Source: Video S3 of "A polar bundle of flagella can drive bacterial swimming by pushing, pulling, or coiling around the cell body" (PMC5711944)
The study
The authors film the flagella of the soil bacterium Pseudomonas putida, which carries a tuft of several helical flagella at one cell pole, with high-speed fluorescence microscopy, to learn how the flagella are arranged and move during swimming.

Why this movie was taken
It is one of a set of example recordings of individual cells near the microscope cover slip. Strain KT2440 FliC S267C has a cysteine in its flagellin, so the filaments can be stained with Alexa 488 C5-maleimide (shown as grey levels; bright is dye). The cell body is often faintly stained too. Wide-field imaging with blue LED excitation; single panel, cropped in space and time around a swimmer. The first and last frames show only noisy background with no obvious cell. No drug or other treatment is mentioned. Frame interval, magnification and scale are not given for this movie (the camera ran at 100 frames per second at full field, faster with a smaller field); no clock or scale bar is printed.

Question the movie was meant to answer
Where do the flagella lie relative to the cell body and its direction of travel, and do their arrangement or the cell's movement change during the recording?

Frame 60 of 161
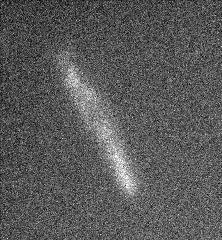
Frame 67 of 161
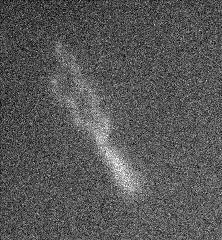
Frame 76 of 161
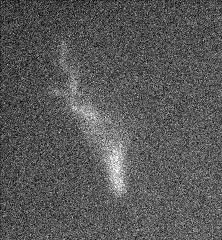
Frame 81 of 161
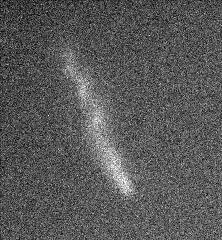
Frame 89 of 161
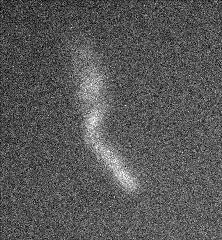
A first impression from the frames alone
Strands appear to zip together from the anchored pole outward before vigorous body swinging returns. At 67 the two strands separate close to the body. By 74-76 the fork is far out along the tuft, with only a short side branch, and by 81 no branch is visible. The fork moves outward while the body still turns slowly, and strong swinging starts only around 80-81. Bundling is usually attributed to rotation and hydrodynamic interaction, so gathering at apparently low rotation is notable. Slow rotation from the base, elastic recoil of hooks and filaments, or crossing in projection could each explain it.

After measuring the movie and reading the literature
Splayed tail filaments regather, base not always first
When two filmed swimming bacteria restarted after a stop, splayed tail filaments closed from the cell outward in two of three measured restarts, but in the restart first reported here the filaments near the cell loosened again partway and the body was already turning, so it was not a clean zip before movement.

A test that the claim needs cannot be run here: single-colour, single-plane movies cannot separate filaments that touch from filaments that overlap, and there is no paralysed-motor control.

A pushing P. putida cell stops near frame 60, its flagellar tuft opens, and it later backs away. The first reader saw the fork between two strands move outward at 67-81 and suggested zipping from the base before strong swinging.

The two strands are real: fits give a long two-strand stretch at 66-72 that swimming frames of the same cell lack. Its inner end lies at 72-96 pixels from the front tip at 65-67, 90-111 at 68-72, about 114-123 at 73-76 and 135 at 80, and is gone by 81. The trend is outward, but stepped, with back-jumps and a closed loop below the fork at 73 and 76. Frame 66 already reads 93, so single steps are not trustworthy.

Two parts of the reading fail. The base does not close and stay closed: width behind the body reaches about 11 pixels at 75-77, with the fork far out, and narrows only by 80. A diffuse wedge is visible there; splaying or blur could cause it. And gathering does not precede motion: the body holds 32-36 degrees at 62-67 while strands spread, turns from 68, and mid-tuft narrowing appears at 69. Vigorous swinging does come later, at 81-83.

Video S6 gave two restarts in one cell. In the second, narrowing runs clearly from the cell to the tips over about four frames while displacement resumes, after a brief closing and reopening at 162-163. In the first, the order holds only over 80-120 pixels, because the tip zone was already narrow. So 2 of 3 measured restarts, in two cells, close base-first; the S3 event does not do so cleanly. S7 and S8 offered no fork to follow.

The likeliest account is ordinary rebundling by restarting motors, with projection exaggerating the fork shift in S3. Passive recoil is less likely, since strands separated during standstill. Rotation is not resolved, so cause is untested.

The paper reports that pauses disassemble the bundle, citing this movie; I found nothing on how it reassembles, although I opened only Fig. 1 as an image. Zip-like, proximal-first filament re-entry is already described in an E. coli model guided by observed events. What is left is a small polar-tuft case of known behaviour, and one uncertain two-pass event.

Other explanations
Projection (about 22% as main cause in S3; probably contributes): overlap of two turning helices shifts in the image. For: about 25 deg of body turning over the same frames, a persistent proximal loop at 73 and 76, lost distal light, back-jumps. Against: the tuft is single-stranded by 81-83, and both S6 restarts end closed.
Elastic recoil with motors off (about 10%). For: no translocation until well after 80. Against: during standstill at 62-67 strands moved apart, and narrowing came only after turning began.
Noise or detector artefact (about 3%) for the two strands: swimming frames lack the long runs. It does limit single-frame fork positions.
Motion blur could produce the 75-78 basal wedge; not separable here.

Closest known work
Nearest: PMC8291660 (opened in passages): E. coli tumbling model with a 'zipping motion' of a filament rejoining the bundle, its polymorphic change starting proximally; its rebundling geometry rests on observed bundling events in its Ref. 37. Same: zip-like, proximal-first re-entry. Differs: peritrichous, polymorphic, modelled. What remains new: per-frame closing order in a polar tuft (3 events, 2 cells), and the basal re-loosening in one.
PMC7242426 (opened in passages): cites Adhyapak & Stark 2015, 'Zipping and entanglement in flagellar bundle of E. coli', and attributes bundling to hook instability, body counter-rotation and hydrodynamics. The cited paper was not found and not read.
PMC9021275 (opened in passages): lophotrichous model with pauses, but one flagellum stands for the bundle.
PMC7940165 (opened in passages): simulated flagella rotate, synchronise, then bundle; no closing order in passages read.
PMC5711944 (source): disassembly at stops only.

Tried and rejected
Single base-to-tip closing front in S3: rejected, width at 60-80 px rose while the fork was distal. Gathering before any motion: rejected, the body turns from 68 and narrowing follows. Smooth fork slide: rejected, runs jump and split. My own earlier claim that the first fork jump coincides with the first body turn: dropped, because frame 66 reads 93 px with the body still. S7 and S8 could not be scored for a fork. Other S6 slow spells were not measured; the last S6 stop (frames viewed to 327) showed no full restart. The first fit script failed on a bound error and was rerun. Crest travel, which might give rotation sense, was not measured.

